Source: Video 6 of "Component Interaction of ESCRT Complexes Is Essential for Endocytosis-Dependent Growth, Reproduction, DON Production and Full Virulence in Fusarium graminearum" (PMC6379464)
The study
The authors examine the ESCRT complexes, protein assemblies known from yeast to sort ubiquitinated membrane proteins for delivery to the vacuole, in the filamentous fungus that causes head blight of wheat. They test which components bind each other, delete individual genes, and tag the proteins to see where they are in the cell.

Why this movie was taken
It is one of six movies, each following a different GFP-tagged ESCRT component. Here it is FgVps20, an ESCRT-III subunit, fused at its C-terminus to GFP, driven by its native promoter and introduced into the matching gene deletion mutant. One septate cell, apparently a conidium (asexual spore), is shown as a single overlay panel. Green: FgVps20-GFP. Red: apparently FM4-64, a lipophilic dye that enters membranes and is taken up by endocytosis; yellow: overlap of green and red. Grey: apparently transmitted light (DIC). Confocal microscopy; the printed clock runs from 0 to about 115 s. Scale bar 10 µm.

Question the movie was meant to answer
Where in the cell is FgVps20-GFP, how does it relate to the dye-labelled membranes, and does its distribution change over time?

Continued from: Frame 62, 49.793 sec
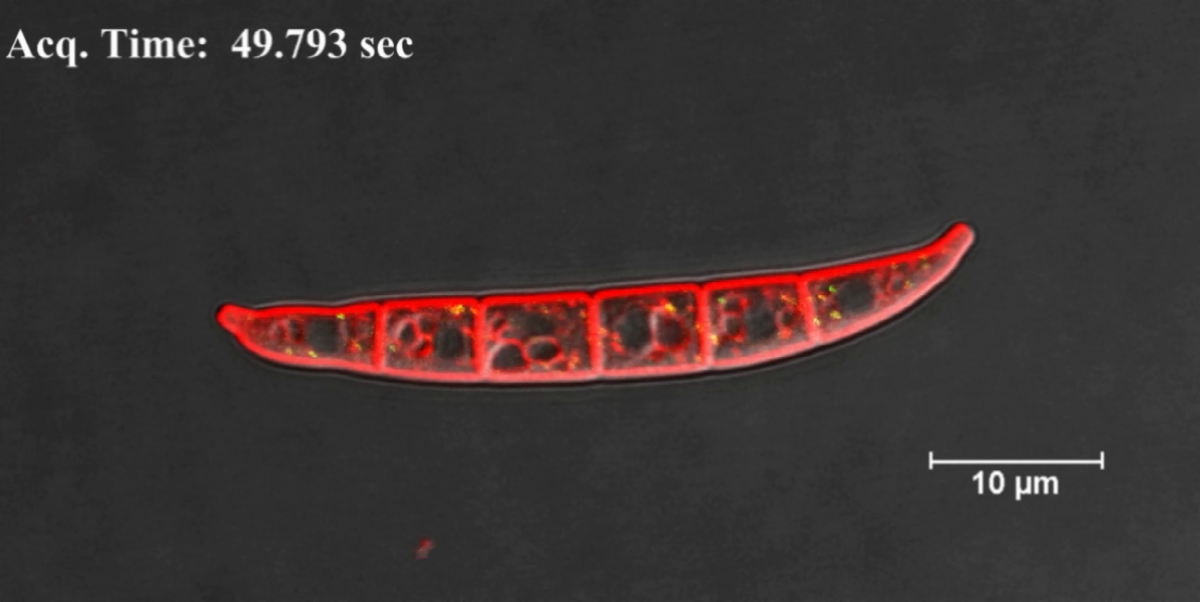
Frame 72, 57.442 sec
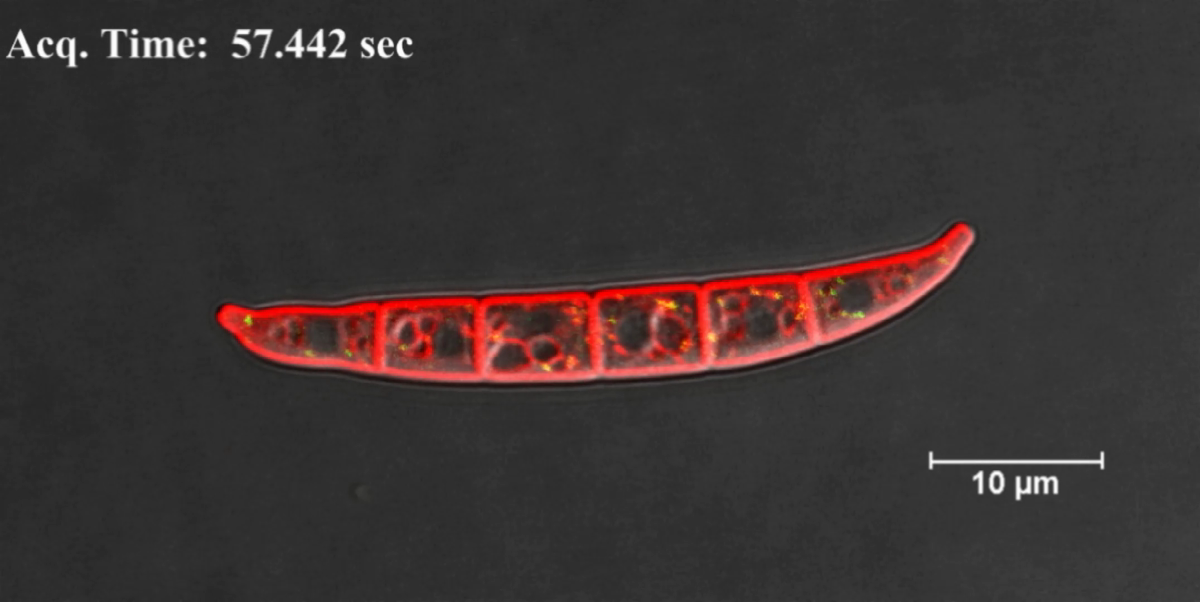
FgVps20-positive endosomes are again spreading and regrouping around the fourth compartment's large vacuole, which barely moves. At 53.6 s the signal at its cortical edge has become GFP-rich, dye-poor streaks along the side facing the fifth's septum; by 57.4 s a bright double-labelled cluster lies under the cortex above the vacuole, with more spots along its far side. Endosomes probably slide through the narrow cytoplasm around the vacuole rather than merge with it, since no GFP enters the lumen.

This rapid swing in GFP-to-dye ratio is faster than dye uptake would readily explain. Exchange of endosomes could cause it. So could movement between channel exposures, if the lasers fired in turn as in related *F. graminearum* imaging (PMC10441910). That artefact suits fast endosomes, but not the GFP-rich spot beside the fifth's small vacuoles, which has kept its place since 30.6 s.

The second compartment's subcortical cluster lasts through 53.6 s, then disperses. Slower bodies remain: signal below the third's oval vacuole spans 53.6 and 57.4 s, as does a punctum newly arrived near the blunt tip, and the fifth's group at the fourth's septum has not moved.

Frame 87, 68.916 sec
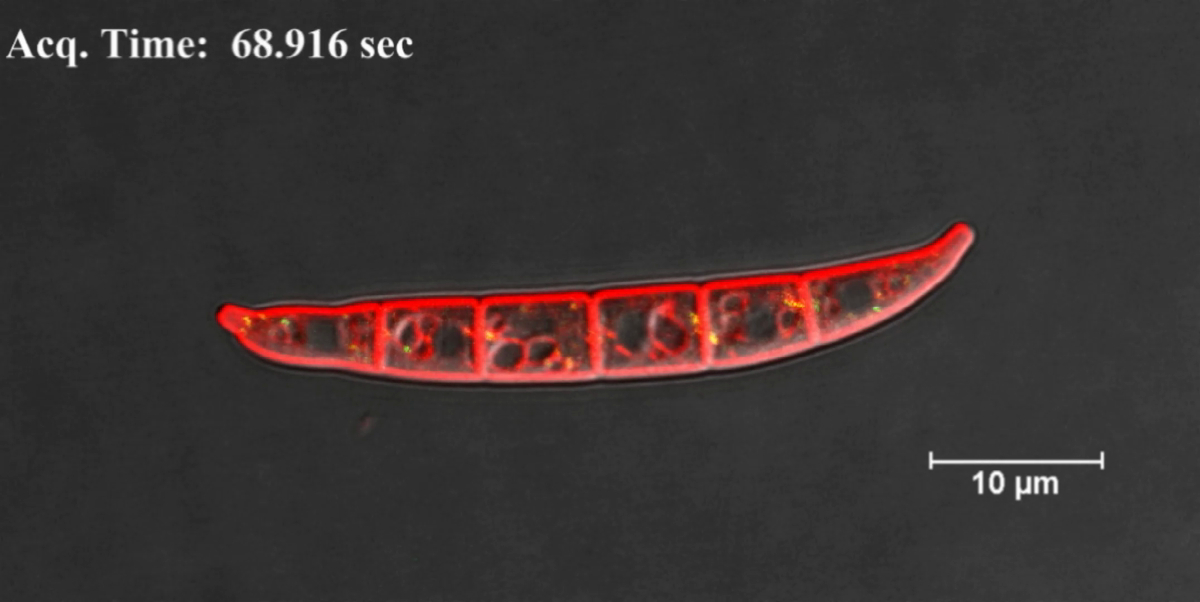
The FgVps20-positive endosomes use a few recurring sites, with different residence times. In the fourth compartment, the bright cluster under the cortex lies about 1.2 µm away, above the nucleus, at 61.3 s, is back beside the large vacuole's cap at 65.1 s, and is gone by 68.9 s, when a double-labelled string appears beside the fifth's septum. If these are the same endosomes, they shuttle along the cortex at a few tenths of a micrometre per second. A dye-stained, GFP-poor patch caps the vacuole at 61.3 and 68.9 s, so it probably belongs to other membrane that the endosomes only visit; the lumen gains no obvious GFP, so fusion remains unshown.

Across that septum, the double-labelled body on the fifth compartment's side is brightest now and has kept within about 0.4 µm since 11.5 s, some 57 s, so it is probably tethered or held out of traffic. Signals now flank the septum, but no crossing is seen. The signal near the blunt tip also persists, yet changes from GFP-rich to more double-labelled, so if it is one body, movement between channel exposures cannot fully explain such swings. Most of the sixth's GFP-rich spots fade, though one remains between its nucleus and cortex.

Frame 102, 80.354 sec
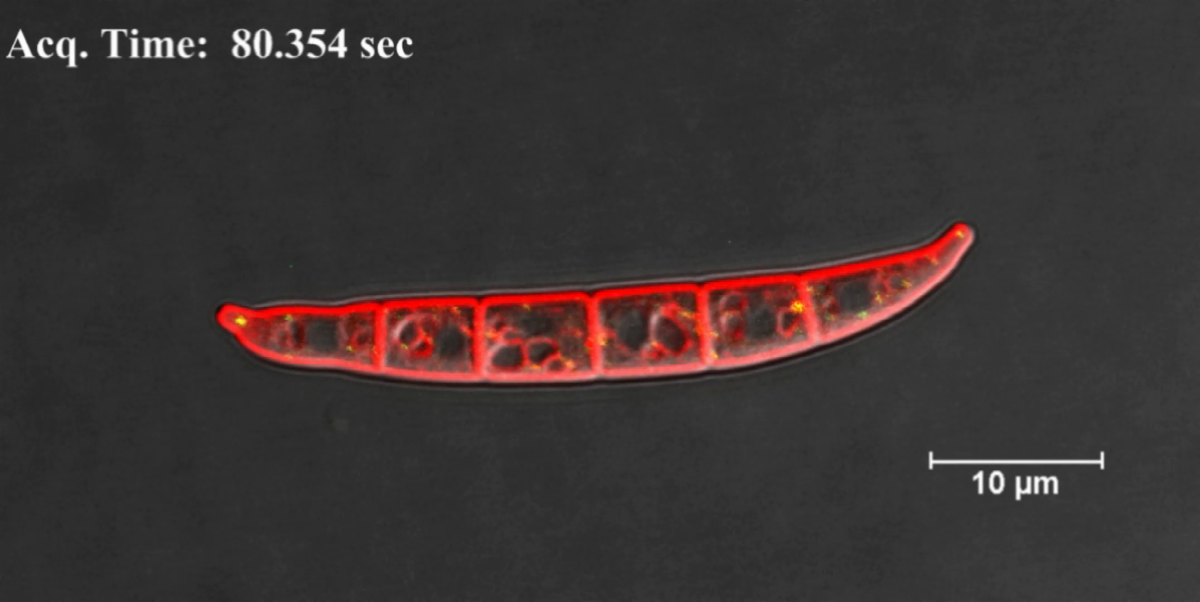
Most FgVps20-positive endosomes keep exchanging places, but a few seem held. Low in the third compartment, GFP signal stays beside the small dye-lined ring in all four samples, 68.9 to 80.4 s, probably tethered there or replaced by successive arrivals. The fifth's double-labelled cluster near the sixth's septum also lasts throughout, but compacts and shifts by up to about 1 µm between its nucleus and small vacuole, so it is confined rather than fixed. By contrast, the fifth's long-held body at the fourth's septum fades from 72.7 s, so even that hold of nearly a minute is reversible. At the blunt tip, long-lived signal brightens as more endosomes gather or come into focus.

The fourth compartment's string is gone by 72.7 s. At 76.5 s a bright cluster sits under the cortex beside the GFP-poor patch capping the vacuole; seeing both together favours separate membranes over Vps20 release. It disperses by 80.4 s.

At mid-septum between the third and fourth compartments, where ascomycete pores usually lie, signal appears first mainly on the third's face, then on the fourth's. Passage is possible but unresolved.

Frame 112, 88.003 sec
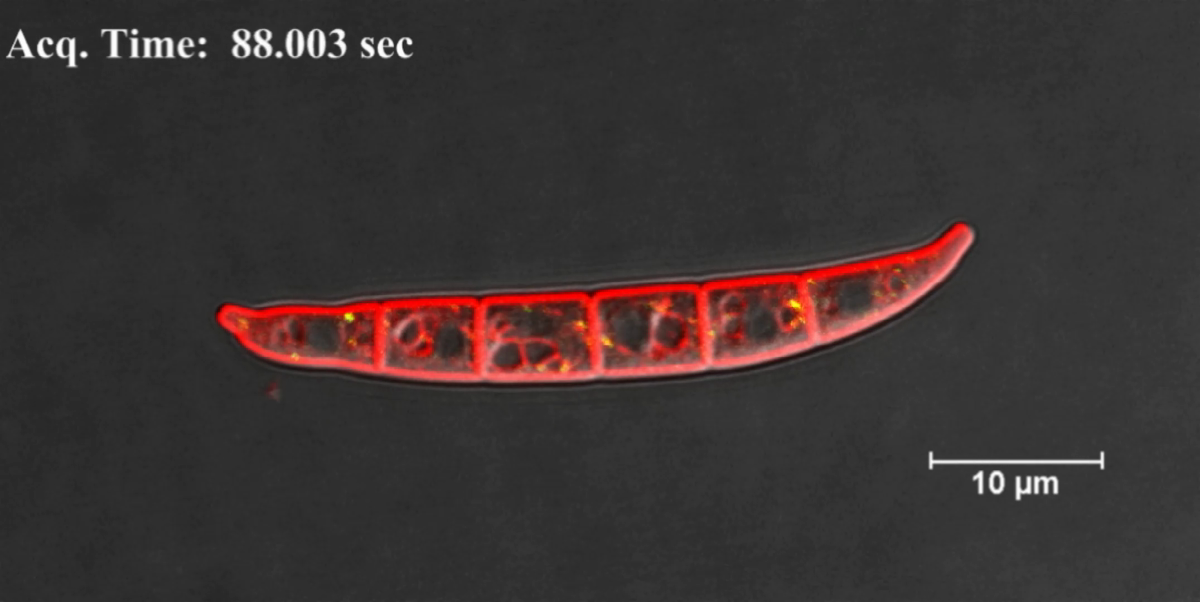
FgVps20-positive endosomes can leave a gathering site quickly. The bright signal at the blunt tip drops by more than half by 84.2 s, leaving weaker puncta there, and at 88.0 s a bright spot appears under the first compartment's cortex, about 6 µm closer to its septum. If part of the tip cluster made that trip, it averaged about 0.8 µm/s, plausible for microtubule motors. No intermediate position is seen, however, so arrival from another depth or gathering of local endosomes is equally possible.

At mid-septum between the third and fourth compartments, double-labelled signal lies on both faces at once at 84.2 s. By 88.0 s one cluster remains against the fourth's face and another lies in the third's cytoplasm, back from the wall. Pore passage would fit, but so would separate groups gathering at the same place.

The fifth's cluster near the sixth's septum has now lasted about 19 s, spreading along the small vacuole-like ring with no obvious GFP in its lumen. This supports confinement or tethering there. Low in the third compartment, more endosomes gather beside the vacuoles.

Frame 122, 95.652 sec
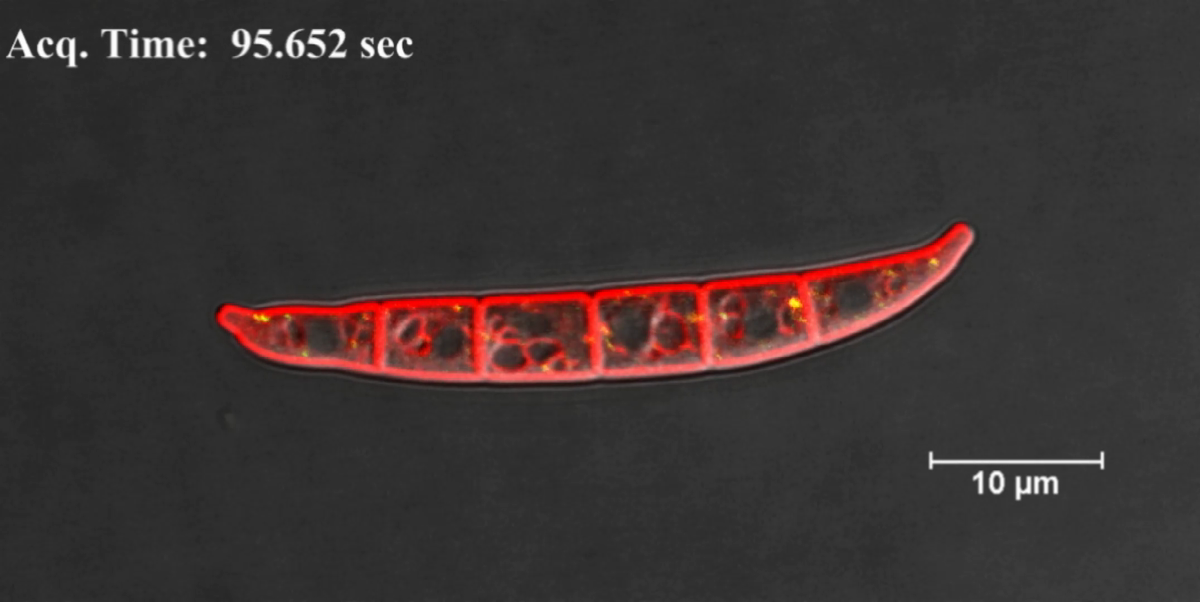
FgVps20-positive endosomes gather again at the blunt tip. By 91.8 s signal near the tip has strengthened while the spot beneath the cortex nearer the septum is still present, so two groups coexist in the first compartment. This favours separate groups filling and emptying these sites, or changing depth, over one cluster travelling between them. By 95.7 s the tip group is stronger and the other has faded.

In the fifth compartment, the cluster spread along the small vacuole-like ring draws into one compact, bright, double-labelled body that holds through 95.7 s, with only a weak punctum left beside the ring. Signal has now stayed near there for about 27 s, favouring sustained tethering or confinement, with no obvious GFP in the lumen.

Traffic at the third–fourth septum remains brief: the fourth's cluster is nearly gone at 91.8 s, then puncta reappear between septum and nucleus. Double-labelled signal also reaches mid-septum between the fourth and fifth, without a visible crossing.

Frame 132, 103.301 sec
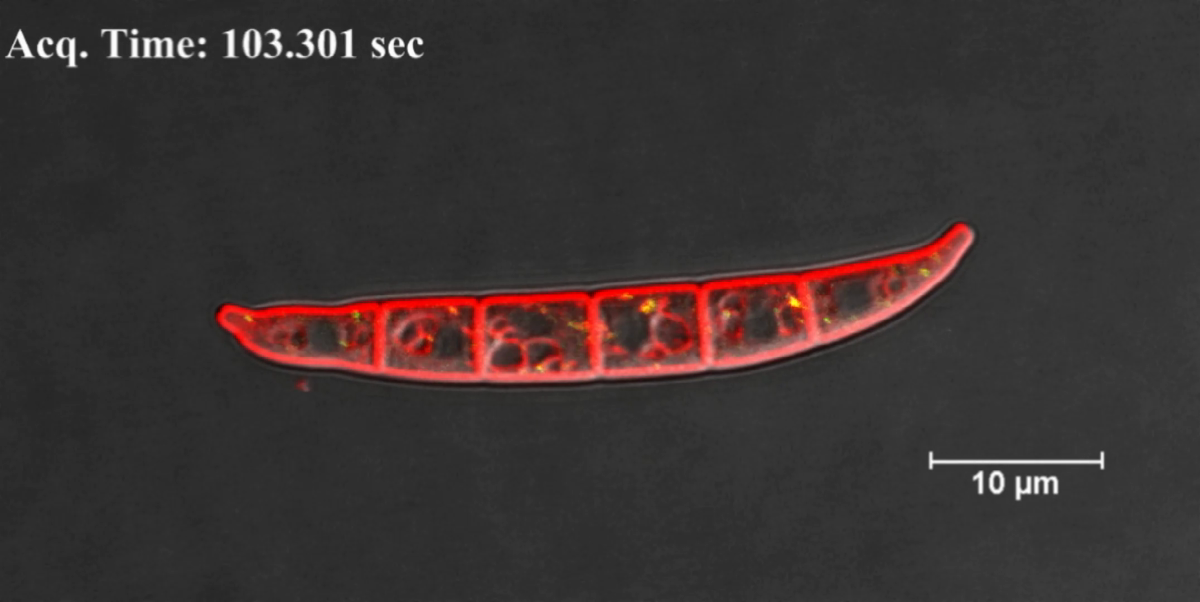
FgVps20-positive endosomes in the fourth compartment return to a familiar site under the cortex, above the gap between nucleus and vacuole. Double-labelled puncta lie at mid-septum with the fifth at 95.7 s, in the corner between that septum and the vacuole at 99.5 s, and as one bright cluster above the gap at 103.3 s. If these are the same endosomes, they skirted the vacuole at roughly 0.4 µm/s, favouring movement within the compartment over passage into the fifth; arrival from another depth remains possible.

At the other septum, signal on the fourth's face dims to a faint remnant while more remains on the third's at 99.5 s, and the third's slanting string then reappears. That recurrence again suggests a preferred route or channel, without a visible crossing. The tip gathering in the first compartment fades as puncta appear nearer its inner septum.

By contrast, the fifth's compact cluster persists, now about 34 s in all, so it is probably tethered or confined while motile endosomes exchange around it. Vacuole lumens still show no obvious GFP.

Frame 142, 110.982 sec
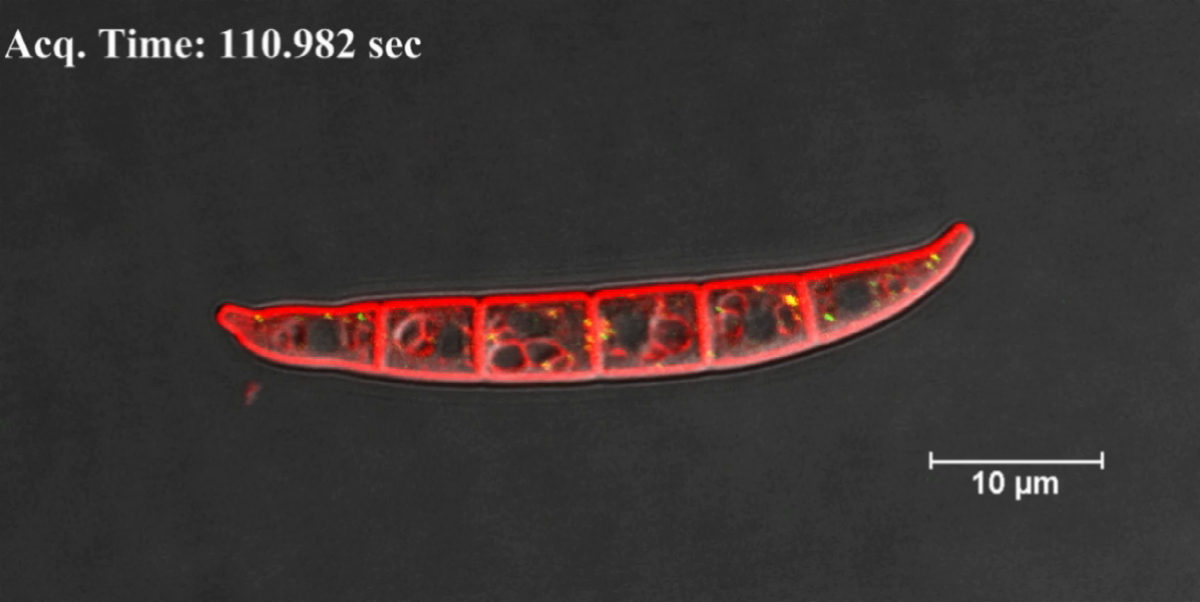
FgVps20-positive endosomes in the fourth compartment abandon the cortical site and collect at mid-septum beside the third, in the gap between septum and nucleus. The cluster under the cortex at 103.3 s is gone by 107.1 s, when the fourth's face of that septum carries a stronger double-labelled group. If they are the same endosomes, they covered about 2.8 µm at 0.7 µm/s, plausible for motors; growth of the faint remnant already at the septum, by recruitment from elsewhere, fits too.

In the third compartment, the slanting string disperses as puncta build up along the same septum. By 111.0 s both faces hold clusters, partly GFP-rich on the fourth's side. Gain on both sides favours separate gathering over net transfer, perhaps at track ends near the pore, though two-way exchange is not excluded.

The fifth's compact cluster persists, now about 42 s. Vacuole lumens still show no obvious GFP.

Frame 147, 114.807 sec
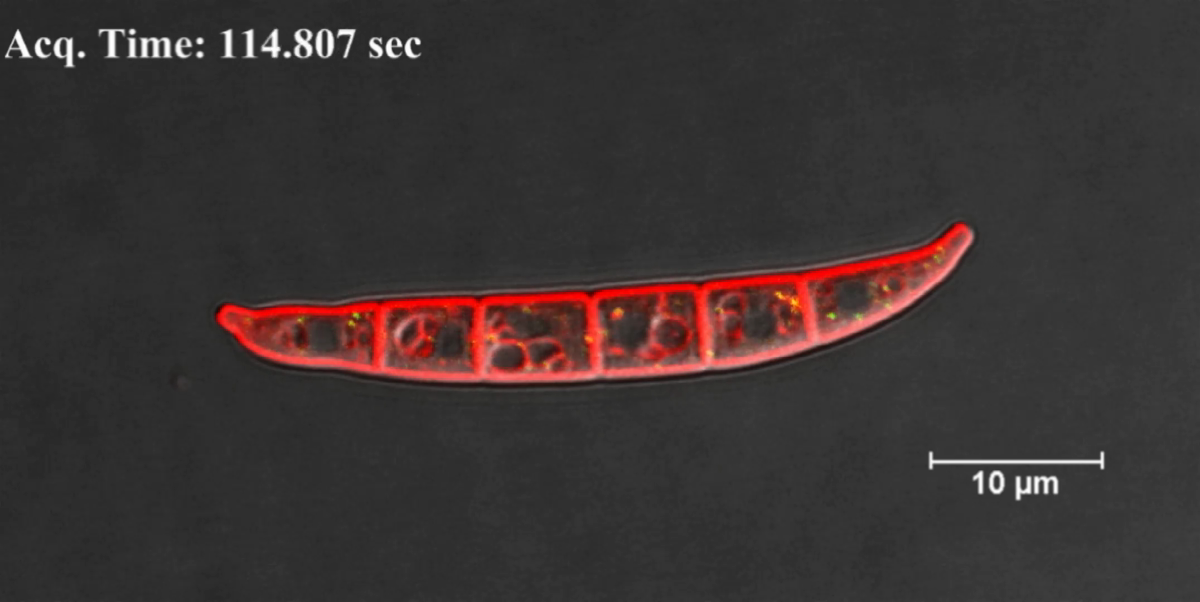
FgVps20-positive endosomes disperse from both faces of the third–fourth septum within 3.8 s, leaving a small double-labelled punctum on the third's face and faint GFP on the fourth's. A compact double-labelled spot now lies about 1.3 µm away, between the fourth's nucleus and cortex, so some may have moved back into that compartment. Loss from both sides gives no sign of net transfer and fits a temporary gathering site, although focal-plane changes remain possible.

The fifth's long-held cluster is looser and dimmer but still in place after about 46 s, so the endosomes there are probably confined or loosely tethered rather than fused. A GFP-poor dye spot again lies within the outline of the fourth's ringed vacuole, inside it or on membrane above or below. GFP-rich spots again lie between the sixth's nucleus and cortex.

Across the movie, FgVps20-GFP stays largely on mobile, mostly dye-positive puncta, consistent with endosomes, with a few held in place for tens of seconds, while vacuole lumens and nuclei show no obvious GFP. The movie does not resolve cargo sorting, ESCRT-III assembly or vacuolar fusion.

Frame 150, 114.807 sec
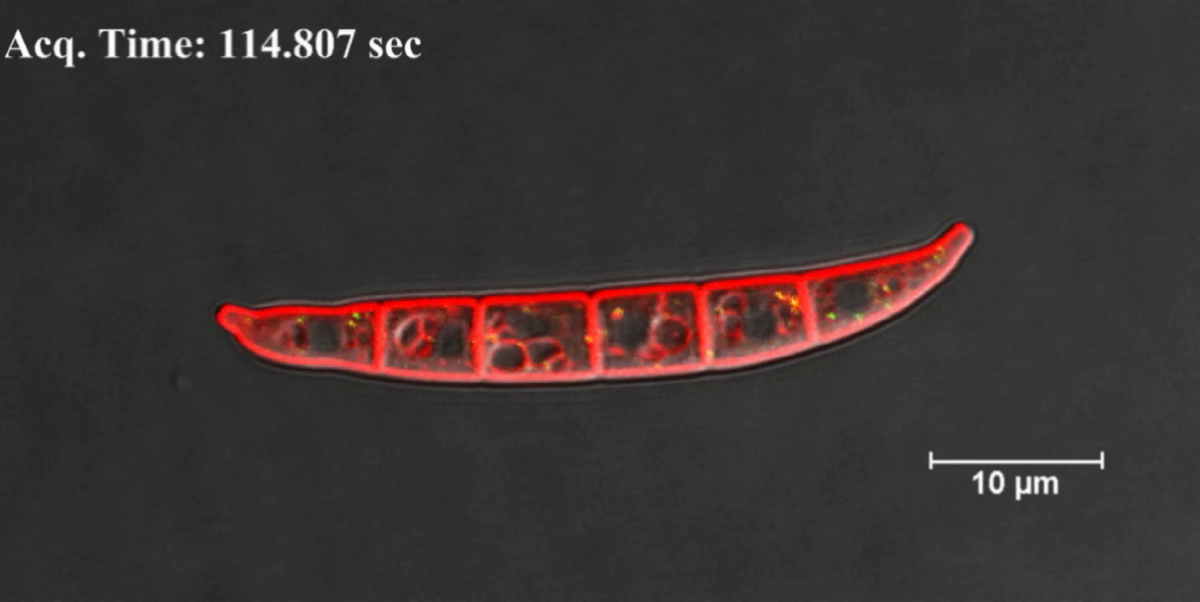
The system shows no further change here: the clock still reads 114.807 s and every FgVps20-GFP punctum, vacuole and septum is where it was, so this is the last acquisition held on screen. The stillness does not mean that endosome traffic has stopped. Until this time point, most puncta changed place within a single 3.8 s interval, and a real pause across all six compartments at once would be unlikely.

The final state therefore stands as already described. FgVps20-GFP sits mostly on small dye-positive bodies, consistent with endosomes, in the cytoplasm around nuclei and vacuoles and near septa, with no obvious GFP in vacuole lumens. How long the fifth compartment's cluster stays, and whether the spot above the fourth's nucleus came from the septum, cannot be followed beyond this point.

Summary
In yeast, Vps20 helps ESCRT-III assemble on endosomes, which package ubiquitinated membrane proteins for the vacuole. In this six-compartment conidium, FgVps20-GFP sits on small bodies in the cytoplasm, mostly dye-positive and probably late endosomes. The dye had already reached internal membranes at 0 s, so the movie follows an endocytic route already in use. Each compartment holds dye-ringed vacuoles and one ring-free body, probably its nucleus, around which the endosomes move.

Most puncta changed place between samples: only about 40% had a punctum within 0.5 µm 3.8 s later, against under 20% expected from later, unrelated samples. Septa, nuclei and large vacuoles barely moved. Endosomes repeatedly gathered and dispersed around vacuoles, under the cortex, at the blunt tip and beside septa. A few sites held signal longer: the fifth compartment at the fourth's septum for about 57 s (11.5–68.9 s), the fifth near the sixth's septum from about 69 s to the end, and the third's oval vacuole for about 19 s (22.9–42.1 s). The cytoplasm beneath the sixth's nucleus was also occupied almost throughout the first 84 s. Motor transport with intermittent tethering is a likely explanation, but sampling every 3.8 s in one focal plane cannot establish it. No fusion or septal crossing was resolved.

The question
The movie answers the question partly. It clearly places FgVps20-GFP on cytoplasmic puncta, not along the plasma membrane or in vacuole lumens (0, 49.8 and 114.8 s). Dye at a punctum is usually higher than at the same place at other times, so the overlap reflects dye that comes and goes with GFP, not just a crowded background; the fifth compartment's cluster at 95.7 s shows it best. Some puncta are GFP-rich and dye-poor, about a third of those in the sixth compartment but at most 7% elsewhere. Overlap therefore supports an endosomal location without proving a shared membrane. The distribution changes at nearly every sample (for example 0 versus 3.8 s), while its overall punctate pattern stays the same. The movie cannot separate endosome movement from Vps20 binding and release, or directed transport from diffusion.

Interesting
First, two places in the fifth compartment kept FgVps20 signal for about 57 and 46 s, one at a septum and one between nucleus and small vacuole, while neighbouring endosomes exchanged. In yeast, ESCRT-III also forms small mobile spots and larger, less mobile ones beside the vacuole (PMC5665648). Tethering before fusion or simple confinement could explain it. I am fairly sure that signal persisted, but unsure that the same endosomes stayed. Fast volumetric imaging with a vacuole membrane marker, with and without loss of the HOPS tether, would test this.

Second, endosomes recurrently gathered at mid-septum between the third and fourth compartments (3.8–19.1 s on the fourth's side, and about 76–111 s, twice on both faces). This could reflect microtubule ends, organisation near a pore, or the narrow gap between septum and nucleus; passage is only a guess. Labelling microtubules, nuclei and pores, depolymerising microtubules, and photoconverting endosomes on one side would distinguish these.

Third, some FgVps20 puncta carried little dye. They could be endosomes the dye has barely reached or Vps20 assemblies off dyed membrane. Movement between channel exposures could explain fast ones, but not the GFP-rich spot beside the fifth's small vacuoles that kept its place from 30.6 to 61.3 s, so my confidence that some are real is moderate. Simultaneous two-channel imaging with Rab5 or Rab7 markers and a dye time course would test it.

